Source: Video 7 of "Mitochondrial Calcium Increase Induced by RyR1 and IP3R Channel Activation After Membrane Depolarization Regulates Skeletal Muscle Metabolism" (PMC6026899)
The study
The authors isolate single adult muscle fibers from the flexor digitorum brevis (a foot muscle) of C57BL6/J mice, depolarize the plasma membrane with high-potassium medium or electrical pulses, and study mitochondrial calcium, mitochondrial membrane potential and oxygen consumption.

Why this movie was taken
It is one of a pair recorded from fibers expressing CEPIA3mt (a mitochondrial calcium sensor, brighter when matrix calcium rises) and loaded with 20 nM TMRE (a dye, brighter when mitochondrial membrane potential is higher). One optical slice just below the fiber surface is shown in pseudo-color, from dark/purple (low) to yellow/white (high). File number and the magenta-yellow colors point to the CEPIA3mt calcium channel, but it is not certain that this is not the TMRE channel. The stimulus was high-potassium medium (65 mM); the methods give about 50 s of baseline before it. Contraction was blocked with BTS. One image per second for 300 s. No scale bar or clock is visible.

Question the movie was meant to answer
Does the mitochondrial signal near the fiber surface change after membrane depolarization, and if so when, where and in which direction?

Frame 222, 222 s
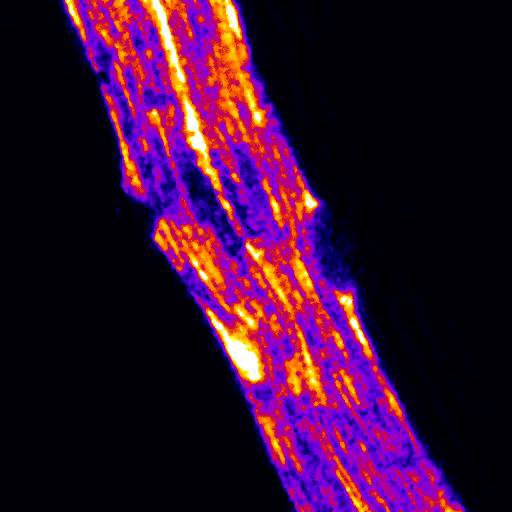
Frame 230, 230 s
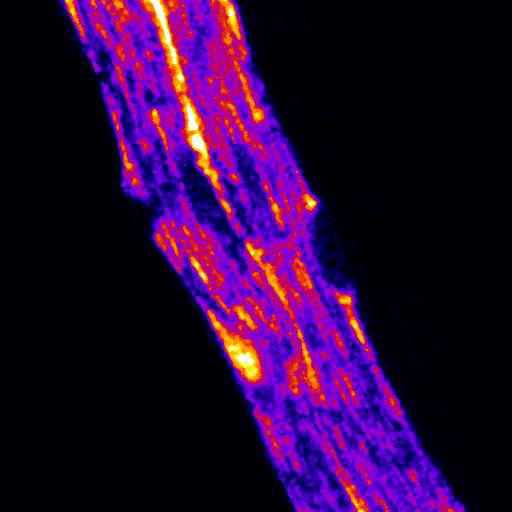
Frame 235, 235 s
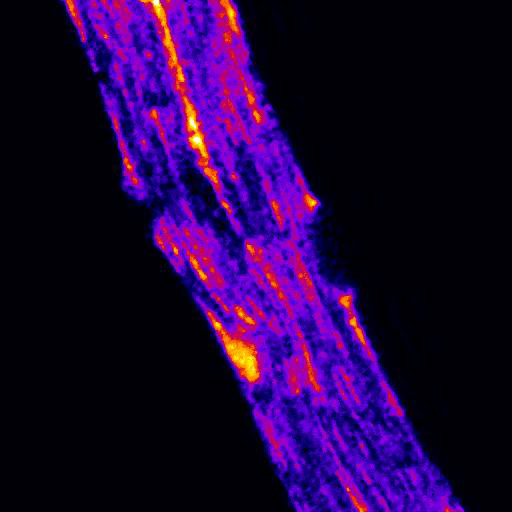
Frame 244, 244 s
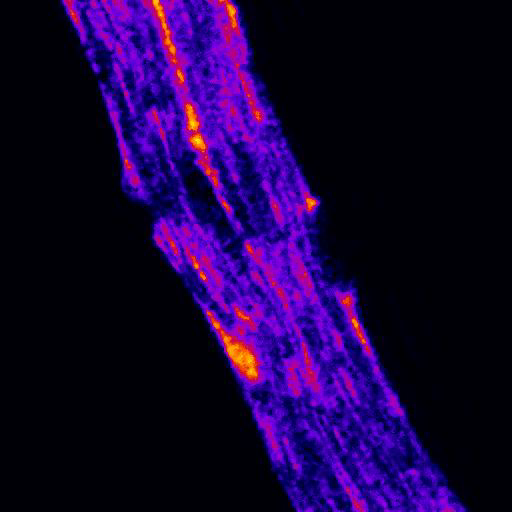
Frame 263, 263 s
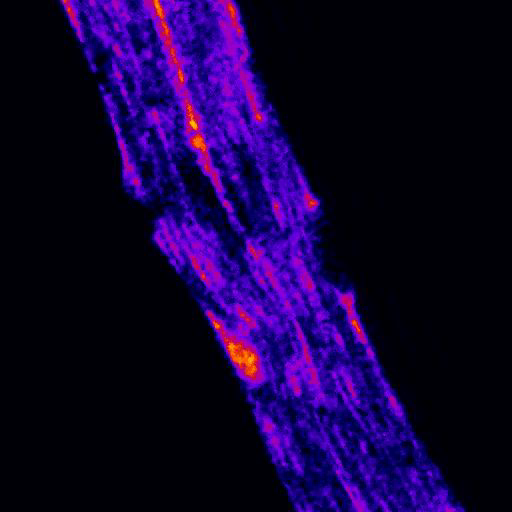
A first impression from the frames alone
Abrupt centripetal loss of the mitochondrial signal from a stable plateau. SEEN: after a nearly flat plateau the CEPIA3mt signal falls by about a quarter by 230 s. The flanks dim first and the middle follows about 2 s later. At 230-231 s the right margin above the kink is already dim while the main string is still saturated. NOTES: the companion TMRE signal collapses in the same seconds and order. INFERENCE: an agent diffuses in from the bath, most likely an uncoupler used for calibration, although none is documented. In a slice just below the surface, the middle should be as close to membrane as the flanks. An inward order therefore suggests that the imaged face is pressed on the coverslip and shielded, or that the slice is deeper than stated.

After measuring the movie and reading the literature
Documented uncoupler wash-in, edges reached before middle
The sudden late fall in mitochondrial signal in this muscle-fiber movie fits the authors' own addition of the uncoupler FCCP, and in this one fiber the edges lost signal about two seconds before the middle.

What could not be tested comes first: there is no second fiber with usable edges, no inert bath dye and no z-position. The claim below therefore covers one fiber recorded in two channels, and the cause of the spatial order is inferred.

The fall itself is real and ordinary. After a nearly flat plateau, the mitochondrial calcium sensor falls from frame 227: 26% down at frame 230, 43% at 235, 60% at 260. The largest four-frame change before it is 2.8 intensity units, against 26.3 in the fall. Shift stays within 0.2 pixel, background is flat and sharpness is not lost. The first reader guessed an uncoupler but said none was documented. It is documented: FCCP, 0.5 uM, at 230 s, and Figure 6A plots both channels falling at that mark. Figures 2 and 3 show the same step in other fibers. Video_1 also has a late abrupt fall; Videos 2 and 3 do not.

The edge-first order is also there. Half-fall comes about 1.9 s later in the middle than near the side edges (interval 1.7-2.2 s), in 31 of 32 row blocks with both edges pooled. Excluding near-saturated pixels and matching brightness does not remove the gradient. Taken side by side, the right edge leads in 16 of 16 blocks and the left in only 13 of 16; the potential dye gives 16 of 16 on both sides. Two of the three exceptions lie at the bright patch on the left edge.

The timing between channels is less uniform than it first appears. Potential begins to fall before calcium in 15 of 16 blocks at each edge, but in only 7 of 16 in the middle (80% level). Loss of potential leading loss of calcium is thus supported at the edges only.

Bath access followed by inward spread of FCCP is the simplest explanation of the order. Inward conduction through linked mitochondria, an idea the source paper favors for its K+ response, is not excluded. FCCP applied locally to the same fiber type acted only near the application site (PMC4178183), but that does not settle spread over one radius. Fibers were plated on gel, so a shielded lower face is plausible; it remains untested.

Left as new is a roughly 2 s lag in one fiber, small beside the 20 s calcium delay the paper reports elsewhere. The K+ rise here shows no consistent edge-first order, and a smaller undocumented drop near frame 262 has only weak order (11 of 16). Low interest.

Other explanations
(1) Laser/gain change or defocus: regions fall at different times, background flat, sharpness not lost, shift no more than 0.2 px; 0.01. (2) Spontaneous collapse: an FCCP step is documented at nearly this time; 0.02. (3) Order from clipping, brightness or raster: survives unsaturated and matched pixels; a raster cannot put both flanks about 2 s ahead; 0.03. (4) Depolarization conducted inward through the mitochondrial network: the source paper itself argues for coupled surface and interior mitochondria; against it, locally applied FCCP in FDB fibers did not affect TMRE beyond 50 um (PMC4178183), but that does not exclude conduction over one fiber radius; 0.07. (5) Regional difference in sensitivity to FCCP: the TMRE lag requires it at the potential level; 0.08. (6) TMRE order reflects released dye leaving from the edges first: possible for TMRE, cannot explain CEPIA, a protein sensor. (7) Part of the CEPIA fall is a pH effect: cannot be separated here; bleaching is too slow (flat plateau).

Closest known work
PMC4178183 (opened, passages): nearest outside paper. Local FCCP (100 uM) on mouse FDB fibers lowers TMRE rapidly and locally, and the authors suggest FCCP may partly diffuse in the myoplasm. Same drug, dye and fiber type; differs in local application, dose and no mitochondrial calcium sensor. PMC6026899 (source, opened): same fall, dose and nominal time; the edge-first order is not described. PMC3855744 (opened, passages): 200 nM FCCP for 20 min lowers TMRE about 19% in FDB fibers; no wash-in kinetics. PMC3789688 (opened; no FCCP match). Left as new: only the approximately 2 s edge-to-middle lag in one fiber.

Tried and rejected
Clipping, brightness, drift, focus, duplicates and background rejected as causes. K+ rise: 10% level at about 43-44 s in the outer 16 px and 51 s in the middle, but 50% level reversed (77-82 s edge, 73 s middle), so no consistent edge-first order. My earlier general statement that TMRE leads CEPIA was dropped for the middle (7 of 16 blocks at the 80% level). Second drop at 262 s: order weak (11 of 16), cause unknown. Per-pixel TMRE 80% map rejected as noise, because TMRE is dim (about 30% of its start) before the drop. No diffusion coefficient: pixel size unknown.

